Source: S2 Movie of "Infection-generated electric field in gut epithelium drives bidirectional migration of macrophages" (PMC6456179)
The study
The authors measure electrical signals in the mouse cecum, then apply electric fields to cultured primary mouse macrophages and test how the cells migrate with and without Salmonella.

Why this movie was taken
It compares mouse peritoneal macrophages in a direct-current field of 4 V/cm. Top panel ("No Bacteria"): unchallenged control cells. Bottom panel ("Plus Bacteria"): cells challenged with Salmonella Typhimurium (strain IR715 according to the text; the caption does not name it). By the general protocol, bacteria were added at 20 per cell, those outside cells were killed with gentamycin, and filming began about 16 h after infection. Imaging is phase contrast with no fluorescent marker, so which cells contain bacteria is not shown. Numbers and yellow or red lines are tracks of selected cells drawn by the authors. The printed "- <----- +" gives the field orientation: cathode (-) left, anode (+) right. One frame every 5 min for 3 h; clock is h:min:s. Scale bar 50 µm.

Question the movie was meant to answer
How do macrophages with and without bacterial challenge move relative to the electric field?

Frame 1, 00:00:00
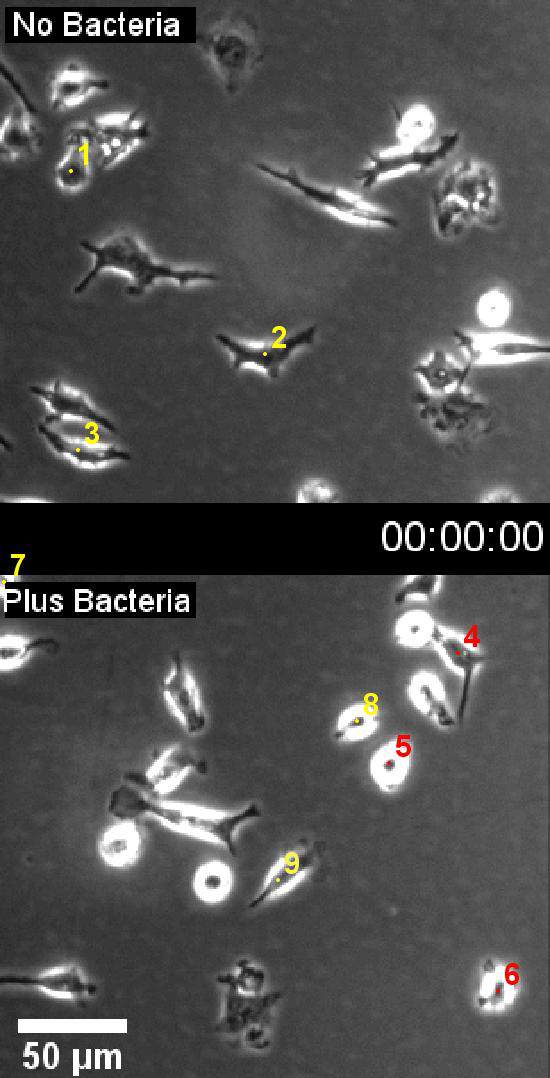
These are mouse peritoneal macrophages, tissue phagocytes that crawl by pushing out actin-rich protrusions, gripping the substrate through integrins and pulling up the rear with myosin. In other cell types, a direct-current field biases this machinery by acting on charged membrane proteins and ion transport, which polarise PI3K and Rho-family signalling; some cells head for the cathode, others for the anode. The experiment asks which way these macrophages go at 4 V/cm, and whether Salmonella, which can survive inside a vacuole and alter host signalling and surface, changes the answer.

At the start, both populations are mixed in shape and show no common front. Many control macrophages are well attached, drawn into spindles or several-armed forms such as cell 2, alongside flat, granular cells and a few rounded ones. The challenged cells include spindles such as cell 9, and cell 4 holds a long, thin process that could be a retraction fibre or a protrusion. More of them look compact and phase-bright, like cell 5, meaning thick and weakly spread. That could reflect infection stress, but also recent plating or chance in a small field. Phase contrast cannot show which cells carry bacteria, and a single frame cannot reveal direction.

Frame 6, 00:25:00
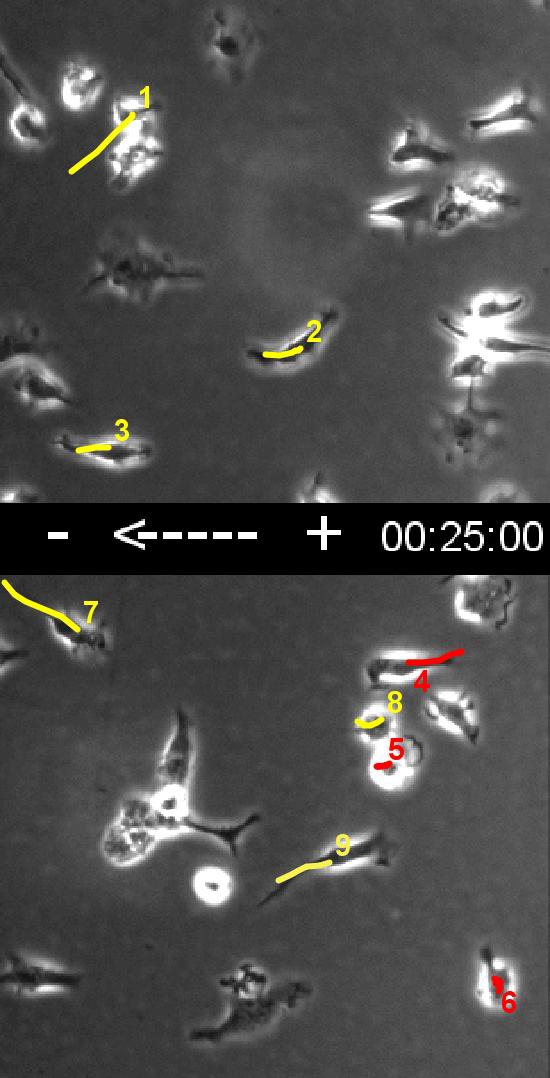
Unchallenged macrophages are polarising and crawling toward the anode, whereas challenged cells divide in direction. Control cells 1, 2 and 3 all gain anodal ground, about 15 to 30 µm along the field axis, and the untracked central spindle shifts the same way; cell 2 draws in its several arms to become a single-axis crawler. Among challenged cells, 7, 8 and 9 also go anodal, and 9 advances with a broad front while its thin tail trails cathodally. Cell 4 instead withdraws its long process, pushes a broad end toward the cathode and travels about 25 µm, while a round neighbour that had touched it spreads and probably moves off the opposite way. Cells 5 and 6 barely move, so their direction is still uncertain; 5 comes into contact with 8.

A flat granular cell and the round cell beside 9 stay put, arguing against drift of the field of view, and opposite movements side by side argue against flow. The field probably biases where actin protrusion wins over rear contraction, and challenge may reverse that bias in some cells through altered surface charge or signalling. Chance turning could still explain one cathodal cell, and the tracks are author-selected.

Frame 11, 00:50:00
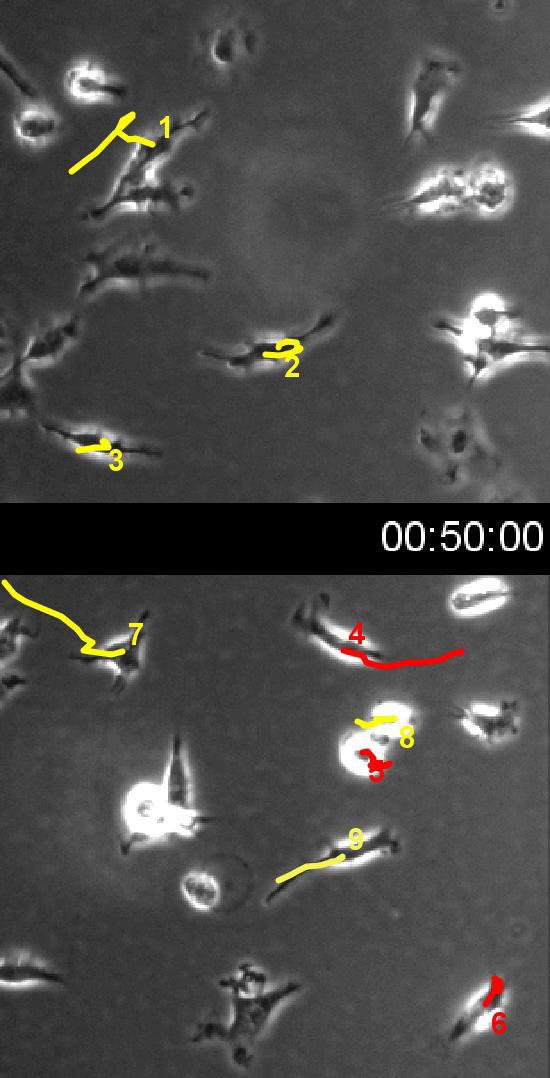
Anodal crawling in the tracked control macrophages becomes hesitant, while the split among challenged cells widens and one challenged cell dies. Cells 2 and 3 grow long processes at both ends and lose net progress: cell 2 slips back about 10 µm and 3 stalls. Probably two competing fronts pull against each other, so the field biases these cells without locking their polarity. Cell 1 turns but ends farther anodal, and an untracked spindle beyond it also advances toward the anode.

Among challenged cells, 4 travels another 30 µm or so cathodally, keeping its broad front ahead of a thin tail even as it veers, so a chance turn is less likely. Cells 5 and 8 slide past each other while still touching, 5 slightly cathodal and 8 anodal, so opposite responses occur in nearly the same local field. Cell 7 gains about 20 µm anodally and 9 slows. Cell 6 elongates late with a slight cathodal shift.

The round cell beside 9 abruptly loses its phase brightness at 00:35, and by 00:50 a clear membrane bubble about 25 µm wide has ballooned from it: its contents have probably leaked out as it lysed. In other macrophages such ballooning accompanies membrane rupture in pyroptosis, a death first described in macrophages infected with Shigella or Salmonella (PMC6294780). No marker here shows the death pathway, or whether this cell held bacteria.

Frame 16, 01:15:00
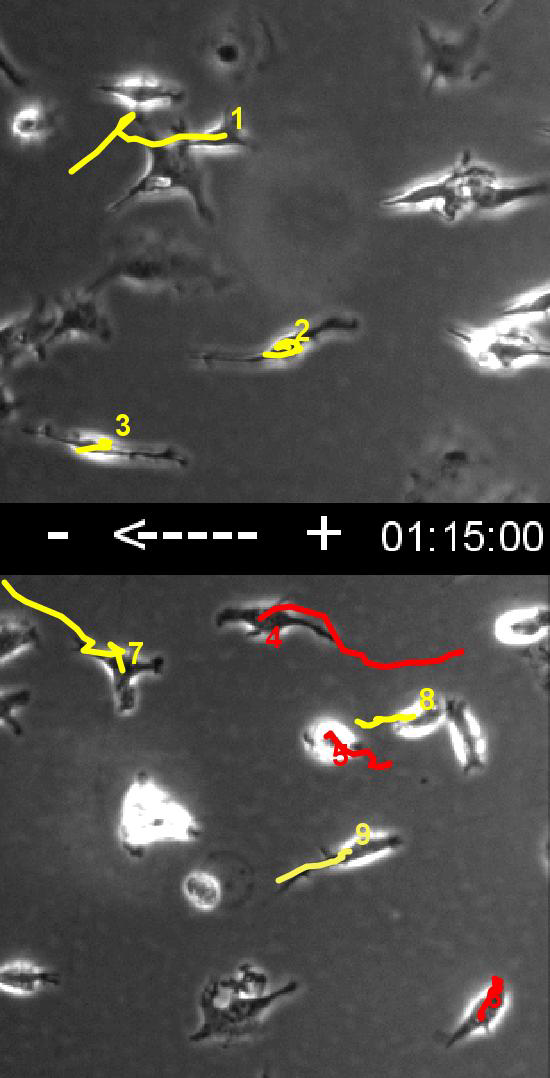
Challenged macrophages now show cathodal steering more clearly. Cell 4 first veers across the field, then extends a broad front toward the cathode and its body follows, gaining nearly 40 µm. Turning back onto the field axis fits continued steering better than mere persistence. Cell 5, compact until now, spreads a thin cathodal lamella and shifts almost 20 µm that way, so the cathodal response is no longer one cell's behaviour. Its former neighbour 8 moves about 10 µm anodally and elongates. Cell 7 turns across the field, 9 nearly stalls, and 6 rounds up and re-elongates with little net gain.

Among controls, cell 1 advances some 30 µm anodally past an overlapping neighbour. Cells 2 and 3 lengthen at both ends while their bodies stay put, supporting competing fronts: protrusion continues, but neither end yields, probably because both adhere. Challenge may change which end wins, though the bacterial load of 4 and 5 is unknown.

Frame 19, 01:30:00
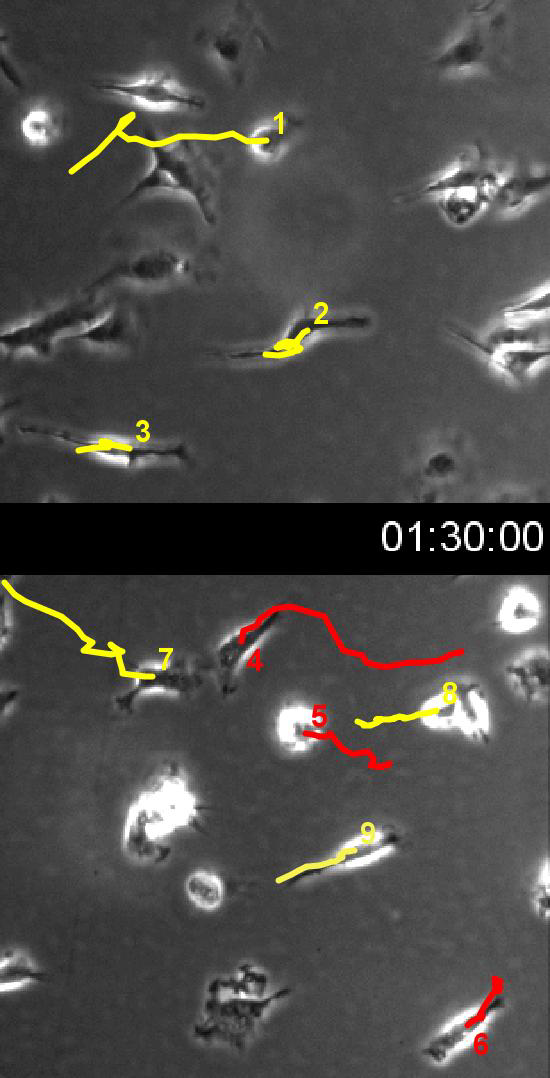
The anodal bias regains the upper hand in control macrophages. Cell 1 moves about another 20 µm toward the anode, ending compact and phase-bright as its long processes shorten. In 2 and 3 the bodies shift roughly 10 µm anodally while long processes still extend both ways, so their stalemate is easing. Probably the anodal adhesions now bear more traction and myosin draws the body toward them, although the cathodal ends have not let go.

Among challenged cells, 5 shifts about 10 µm cathodally while staying compact. The remains of the lysed cell keep their place as their membrane bubble shrinks and collapses, so the field of view is not drifting, and 8 moving the other way argues against flow. Cell 6 now commits more clearly, sending out a thin oblique cathodal process that its body then fills. Cell 4 slows and swings its broad front across the field, so its steering is loose. Cell 7 realigns with the field and gains about 15 µm anodally, 8 moves anodally against its neighbour, and 9 stays stalled. Challenge thus still accompanies mixed directions, with the cause in individual cells unresolved.

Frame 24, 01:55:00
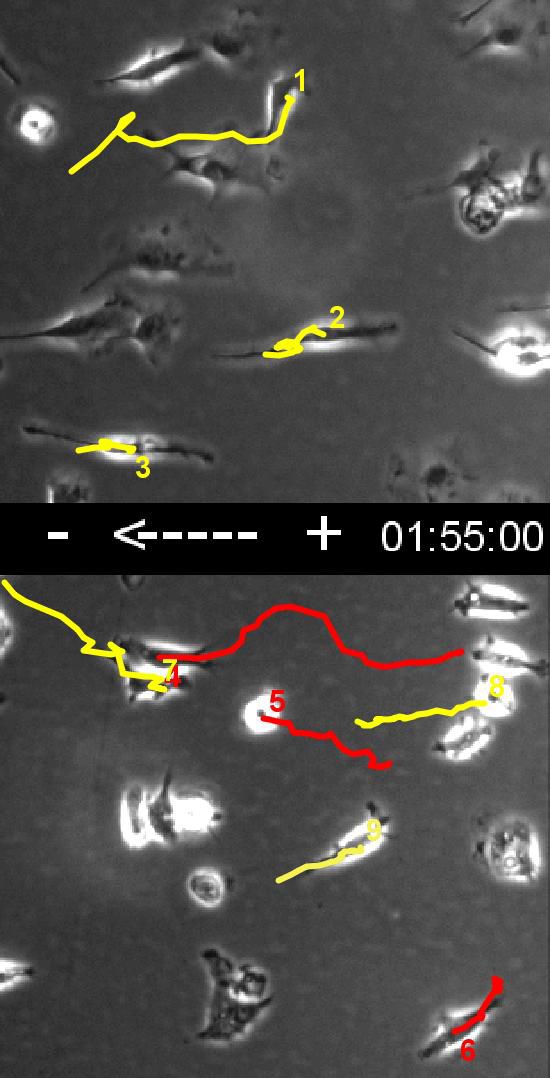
Challenged macrophages now steer cathodally in greater numbers. Cell 4 realigns with the field and travels about 35 µm toward the cathode, meeting cell 7 head-on at about 01:35, then sliding alongside it instead of recoiling. Contact therefore does not override its polarity, though 7, jammed against it, makes little anodal headway. Cell 5 gains almost 20 µm cathodally while rounded and bright, so it needs only small or short-lived protrusions, and 6 creeps the same way. Several untracked cells entering from the anodal side also shift cathodally, which makes track selection a weaker explanation; the lysed cell's remains stay fixed, so the field of view itself is not shifting.

Cell 8 still moves about 20 µm anodally, reaching toward one of these incoming cells and ending in contact with it, so touch may help steer it. Cell 9 forks and swings its front while its body stalls.

Among controls, cell 1 re-elongates and turns mostly across the field, 2 edges anodally and 3 remains held between its two processes: the anodal bias persists, but loosely.

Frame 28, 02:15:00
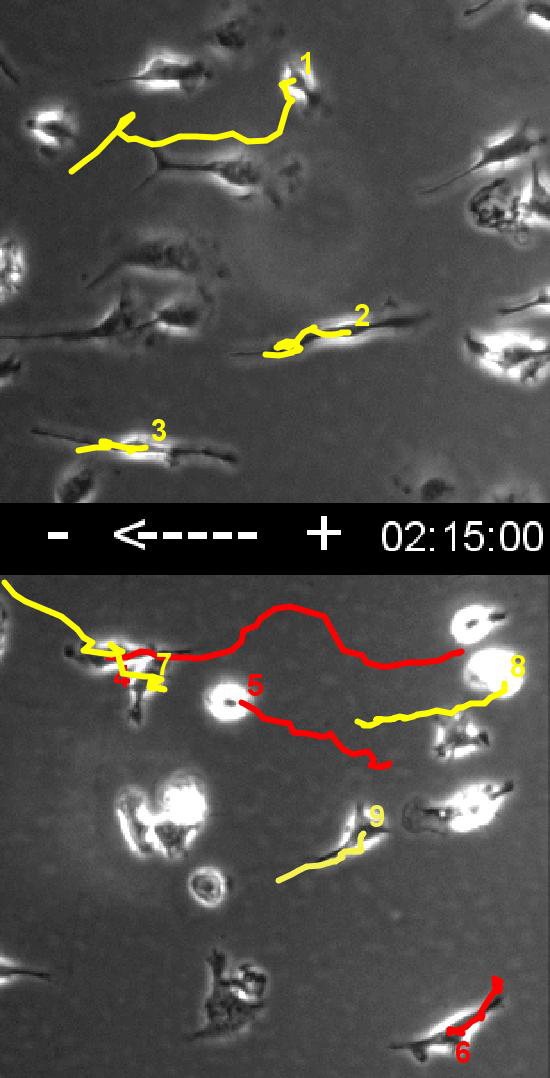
Control macrophages are turning their anodal bias back into body movement. Cell 2 lengthens its anodal process, draws up its cathodal end and advances about 10-15 µm; in cell 3 both tips and the body shift slightly the same way. The earlier stalemate is thus easing, probably because the cathodal adhesions now yield to myosin pull. Several untracked controls also gain anodal ground with thin tails trailing cathodally, though cell 1 mostly turns across the field.

Challenged cells still favour the cathode. Cell 5 alternates between spreading and rounding yet gains about 10 µm, supporting the idea that brief protrusions suffice. An untracked flat, granular neighbour polarises: it elongates, swings round and spreads a thin cathodal lamella ahead of a narrow anodal tail. Cell 4 slides farther cathodally over 7, where their overlap obscures 7's response. Cell 6 retracts, then re-extends cathodally with little net gain. Cell 8 edges anodally into a compact cluster, so contact may be steering it, while 9 reorients its front without advancing.

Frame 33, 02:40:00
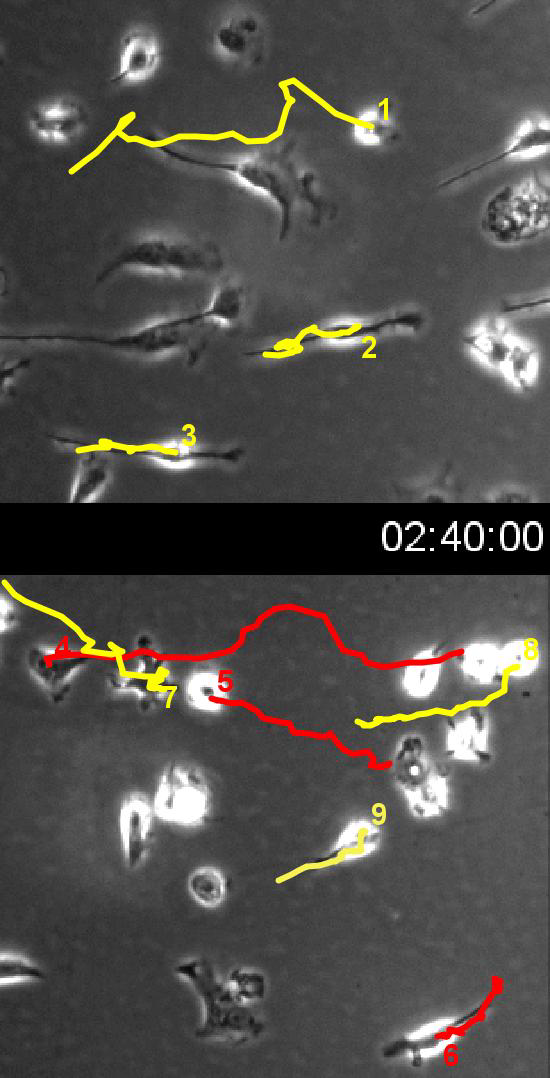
Both opposing biases persist. Control cell 1 turns back onto the field axis and gains about 35 µm anodally while compact, so its cross-field excursion was temporary. Cell 3's body slides another 10-15 µm toward its anodal tip while both processes remain, consistent with traction winning there before the cathodal adhesions release; cell 2 barely advances. A nearby untracked control spreads a broad anodal front and draws its body after it, trailing a long cathodal tail. Another, however, drifts about 15 µm cathodally as it rounds up, so control bias is not uniform.

Among challenged cells, 4 pulls clear of 7 and travels about 25 µm cathodally. Freed from 4 by 02:20, 7 still makes no net anodal progress and stays many-armed, so jamming alone does not explain its stall. Cell 5 gains about 15 µm, changing shape repeatedly, and 6 creeps cathodally. Two untracked cells also shift cathodally, one trailing a thin anodal process. Cell 8 inches anodally within its cluster; 9 compacts without advancing.

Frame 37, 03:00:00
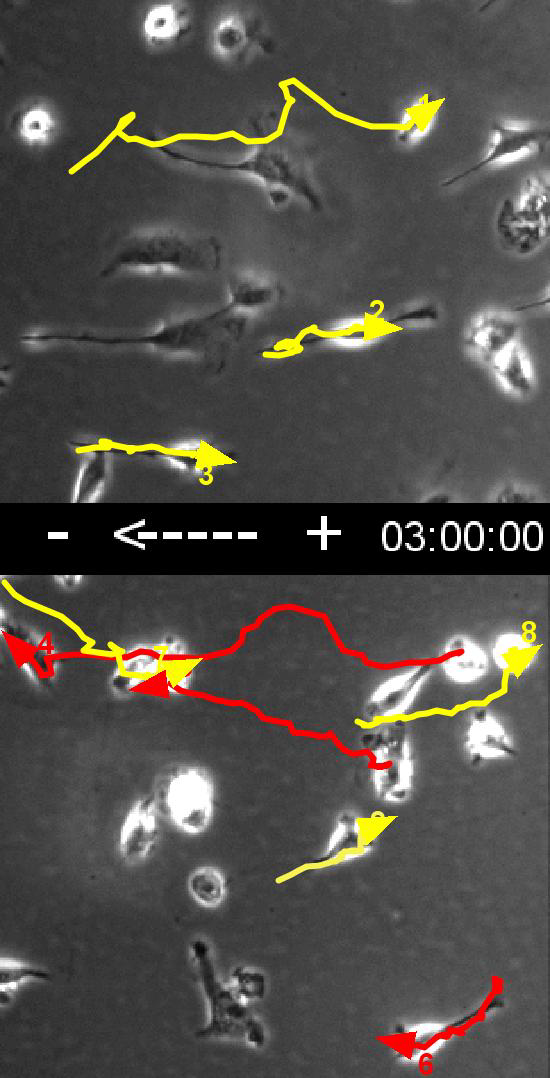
The movie ends with control macrophages still mostly biased to the anode and challenged ones split. Control cell 1 glides steadily about 20 µm anodally while compact. Cell 3's cathodal process shortens as its body gains about 10 µm, and a very long-tailed untracked control near cell 2 draws in its rear while its anodal end edges forward. This is consistent with rear release having limited progress. Control direction is still loose: the cell that had drifted cathodally while rounding shifts back about 10 µm anodally, while another rounded one slips about 10 µm cathodally.

Among challenged cells, 5 gains about 15 µm cathodally and runs into 7, which stays nearly in place. Cell 4 pauses, then resumes obliquely toward the cathode. Cell 6 lets its body slide some 7-9 µm cathodally into its leading end, leaving a thin anodal tail, so it is still migrating. Two untracked cells shift cathodally by 10-15 µm, but a third near them moves slightly anodal. Cells 8 and 9 stall, their anodal gains mostly earlier and the final arrowheads overstating them.

Over 3 h, challenge accompanies cathodal steering in some cells, probably through altered surface or signalling. Whether those cells carry bacteria remains unseen, and no field-free control is shown.

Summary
Macrophages crawl by balancing actin protrusion at a front against adhesion and myosin-driven retraction at the rear; an electric field can bias where the front forms. Unchallenged macrophages began moving anodally by 00:25. Cell 1 travelled farthest, about 160 µm in 3 h, despite crossing the field around 01:55-02:15. Cells 2 and 3 stalled from 00:50 to 01:15 with processes extended both ways, then gained about 40-55 µm in total as their bodies shifted anodally and their cathodal ends partly gave way.

Challenged macrophages split. Cell 4 turned cathodally by 00:25, veered around 01:15-01:30, realigned and covered about 200 µm. Cell 5 followed from about 01:15, gaining roughly 100 µm, and 6 crept about 35 µm the same way. Cells 7, 8 and 9 went anodally, but 9 slowed by 00:50, 7 made no net headway after 01:30 and 8 stalled at the end. One round challenged cell lost its phase brightness at 00:35 and ballooned a clear membrane bubble, so it probably lysed; its remains stayed fixed. The field probably acts through membrane proteins and PI3K or Rho-family signalling, none of which is visible here.

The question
Unchallenged macrophages move toward the anode, whereas challenged macrophages divide, some going to the cathode and others to the anode. The movie answers this partly. The direction of the tracked cells is clear: compare 00:00, 01:30 and 03:00, when 1, 2 and 3 have all gained anodal ground, 4, 5 and 6 cathodal ground, and 7, 8 and 9 anodal ground. The lysed cell's fixed remains rule out drift of the field of view, and neighbours moving in opposite directions argue against flow. In the study's other movies, unchallenged peritoneal macrophages filmed with the electrodes on opposite sides also shift to the anode; marrow-derived macrophages shift anodally when unchallenged or given beads, but on balance cathodally after Salmonella. However, only nine author-selected cells are tracked here, untracked controls are not all anodal, and this movie has no field-free or reversed-field control. It cannot tell whether cathodal cells are the ones containing bacteria, or establish a mechanism.

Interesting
Anodal movement fades in challenged cells: 9 and 7 advance early, then stall, while 4 and 5 continue cathodally. Challenged cells might be switching polarity over time, but contact or chance could explain three cells, so confidence is low. Longer filming with fluorescent *Salmonella* and field reversal would test this.

Cell 5 travels far while often compact and phase-bright, whereas well-spread 2 and 3 are held between two processes. Weak adhesion may ease displacement, and rear release may limit the spindles. The association is clear, the cause moderately likely. Traction-force imaging, with integrin or myosin inhibition, would test it.

Cell 4 meets 7 at about 01:35, slides over it and is clear of it by 02:20, continuing cathodally. Field-guided polarity may override contact repulsion, or challenge may weaken it. The passage is clear, but one encounter leaves the explanation uncertain. Scoring collisions with and without field and bacteria would separate these.

The lysing cell shows that challenge may also cost cells. Ballooning with membrane rupture resembles pyroptosis (PMC6294780), but one unlabelled death cannot be tied to infection. A membrane-impermeant dye with labelled bacteria would test it.

